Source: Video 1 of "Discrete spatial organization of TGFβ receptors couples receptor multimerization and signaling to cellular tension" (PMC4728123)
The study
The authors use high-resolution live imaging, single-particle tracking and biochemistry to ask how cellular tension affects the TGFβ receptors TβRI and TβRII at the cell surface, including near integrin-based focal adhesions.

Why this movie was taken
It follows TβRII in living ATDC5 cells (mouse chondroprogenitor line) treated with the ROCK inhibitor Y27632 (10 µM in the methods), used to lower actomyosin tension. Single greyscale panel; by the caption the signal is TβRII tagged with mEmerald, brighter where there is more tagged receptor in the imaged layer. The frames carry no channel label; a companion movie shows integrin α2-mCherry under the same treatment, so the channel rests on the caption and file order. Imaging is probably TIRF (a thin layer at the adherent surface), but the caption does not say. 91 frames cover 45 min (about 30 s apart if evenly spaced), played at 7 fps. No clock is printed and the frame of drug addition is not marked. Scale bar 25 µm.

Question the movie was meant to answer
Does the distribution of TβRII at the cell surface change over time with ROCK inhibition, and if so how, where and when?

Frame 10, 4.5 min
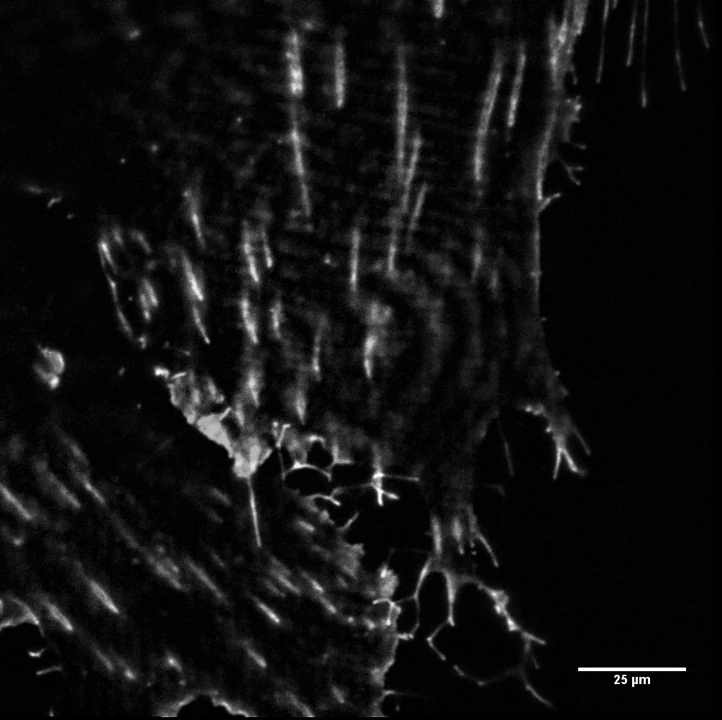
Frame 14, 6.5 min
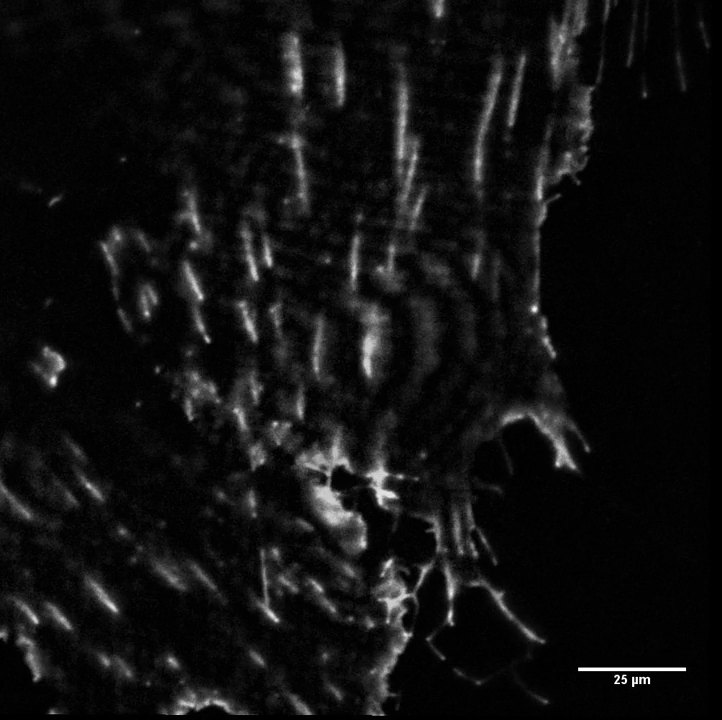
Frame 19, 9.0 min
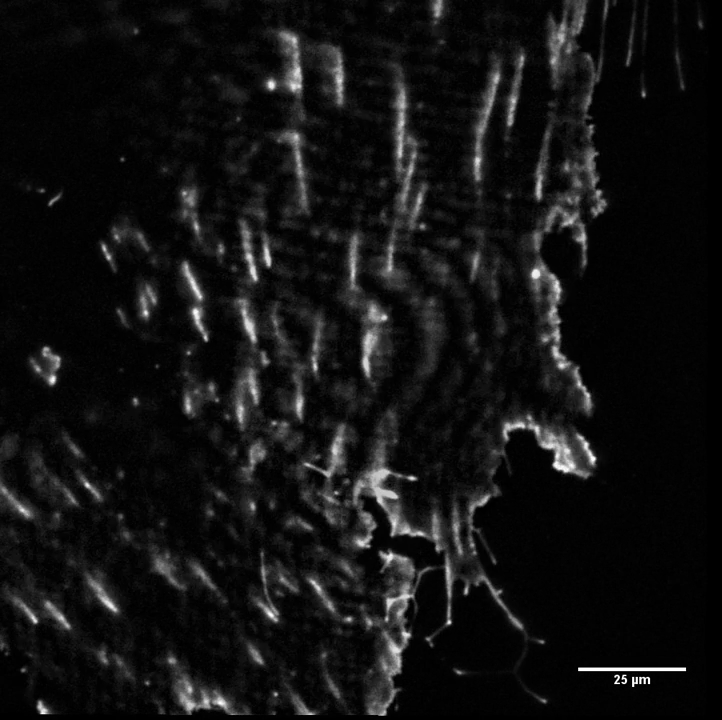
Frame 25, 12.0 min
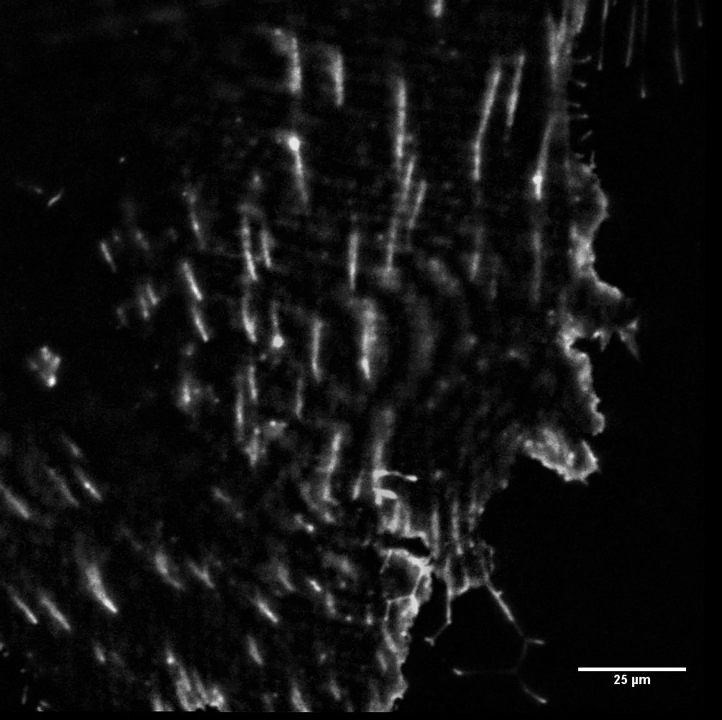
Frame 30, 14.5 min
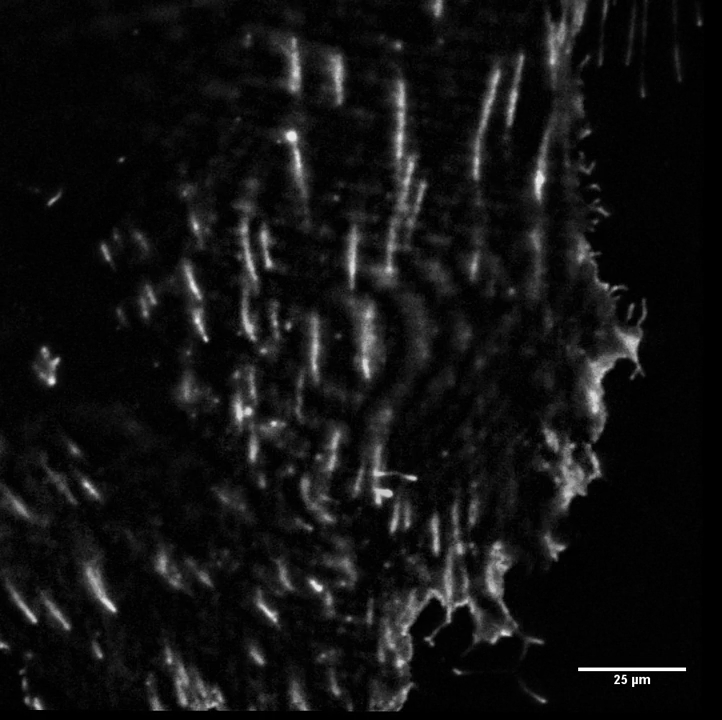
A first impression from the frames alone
TβRII outlasts integrin α2 at the largest adhesion sites. Seen: long TβRII streaks keep place and orientation for 45 min while the margin turns over within minutes. By the notes, integrin α2 at the same cores falls to about half. Inference: the core pool may be held by something other than integrin density, such as a residual plaque, bound matrix or ligand, or a persistent membrane imprint. Loss of tension would then uncouple receptor from integrin rather than release it.

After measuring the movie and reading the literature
Receptor streaks and integrin streaks both persist
In one cell treated to lower its tension, TGFβ receptor lines stayed in place for 45 minutes at 12 of 12 long adhesion sites, but integrin was still there at all 12 too; the receptor had filled the integrin core, and the change in their relative brightness cannot be separated from bleaching and image scaling.

First, what cannot be tested here: there are no raw counts, bleaching control, membrane label, FRAP or vehicle movie, and only one run. Whether receptor and integrin truly uncouple therefore cannot be told.

The long TβRII streaks do stay put. Movie 1 was drift-stabilised by up to 46 px, about 10.6 µm, while Movies 2 and 3 were not; streaks and off-cell debris then hold position together.

The headline, that TβRII outlasts integrin, fails. At the last frames integrin α2 is still detected at 12 of 12 long adhesions, on the same lines as TβRII. It has dimmed: the α2 core falls at 12 of 12, to a median 0.42 of its start in display units, while core TβRII rises at 12 of 12, median 2.1-fold. The direction of the first reader's contrast is thus right; its size is not readable.

TβRII also changes shape. At the start it shows two flanking peaks at 8 of 12 sites; later one central peak at 12 of 12. Core-to-flank ratio rises at 10 of 12, mostly within the first few minutes. This is the paper's own finding: ring collapse and convergence on α2 within 15 min, in Figure 6A,B, which appears to show these streaks. Against simple movement, flank signal does not fall at 8 of 12 and band signal rises at 10 of 12; rescaling or membrane approach could explain that. Stricter fixed masks show less retention, with 3 of 12 upper sites ending below their start.

The ratio change is not special to the largest sites: both proteins are kept better at longer adhesions, and the ratio gain is similar (2.9 and 2.6). Off-cell red noise rises about fourfold by frame 41, with little clipping, as expected if a fading channel was stretched; the green estimate is unreliable. Some early integrin loss is probably real, because 7 of 8 upper streaks are far dimmer than three adhesions of the lower cell in the same red frames, but that gap mostly closes by frame 61.

Core filling need not wait for integrin loss: site 10 keeps 0.95 of its red while core TβRII rises 1.7-fold, though it is one clear case.

The simplest account is that lower tension lets TβRII fill the core, and long adhesions decay slowly with both proteins present. Adhesion proteins leaving at different rates after Y-27632 are known (PMC3767655). What is left as new is small: co-persistence to 45 min in one run. A TβRII pool held independently of integrin remains possible and untested.

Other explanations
1) Differential bleaching and display scaling make most of the late ratio change. For: red noise up ~4x by frame 41 with little clipping, rising red background; similar ratio gain at long and shorter sites. Against as sole cause: uneven red loss within the same frames, and shape change within green. ~50% as main cause of the ratio, ~15% as everything (the shape change is then unexplained).
2) TβRII held independently of integrin density (plaque, ligand, matrix). For: red down and green up at 12 of 12 in display units; paper's Figure 6F loss of αV-TβRII association. Against: integrin never disappears (12 of 12) and footprints coincide. Untested. ~15%.
3) Membrane geometry: relaxed membrane lies closer to the glass over old adhesions, or an imprint. For: TIRF, fringes across the cell, band and core green both rise. Against: TβRI shows no ring in Figure 3, so geometry alone does not make the starting pattern. No membrane label; ~20% as a contributor.
4) Red-to-green bleed-through. Against: green rises as red falls. <3%.
5) mEmerald dequenching as mCherry is lost. For: core green rises where red falls. Against: site 10 fills with red at 0.95. ~5%.
6) Misregistration: reading Movie 2 at Movie 1 coordinates fakes a collapse (145.6 to 13.5 by frame 11; registered 115.7). Removed here.

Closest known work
PMC4728123 (opened, source; nearest): same drug, cells and apparently the same streaks; reports ring collapse and colocalisation with α2. Left as new: only that both lines still coincide at 45 min at 12 of 12 long sites in one run, and an uncalibrated ratio change.
PMC3767655 (opened by passages): after Y-27632, eight adhesion proteins leave at different rates (zyxin/VASP 7-8 min; talin, paxillin, ILK ~16; FAK, vinculin, kindlin-2 25-28), bleaching-corrected. Same kind: one component outlasting another. Differs: HeLa, no TGFβ receptor, integrin not among the eight.
PMC6639384 (abstract only): ~40% of paxillin and vinculin stably bound for over half an hour in photobleaching experiments.
PMC5413901 (opening only): fly muscle adhesion components under altered contractility, all tested still present.

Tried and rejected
Whole-frame intensity as bleaching control: green percentiles stay nearly constant, suggesting rescaling. Debris as bleaching reference: fluctuates in both channels, red 72-153. Core/edge ratio: the edge is a new protruding margin. Same-pixel reading of Movies 1 and 2: 46 px drift. Dividing by off-cell noise: green clipped at zero in up to 38% of pixels, video compression, and the patch is invaded after ~frame 41. First analysis used 7 hand-picked streaks; replaced by all 12 long ones, which added the 2 sites without core/flank rise. Six literature searches found no report of TβRII outlasting integrin.

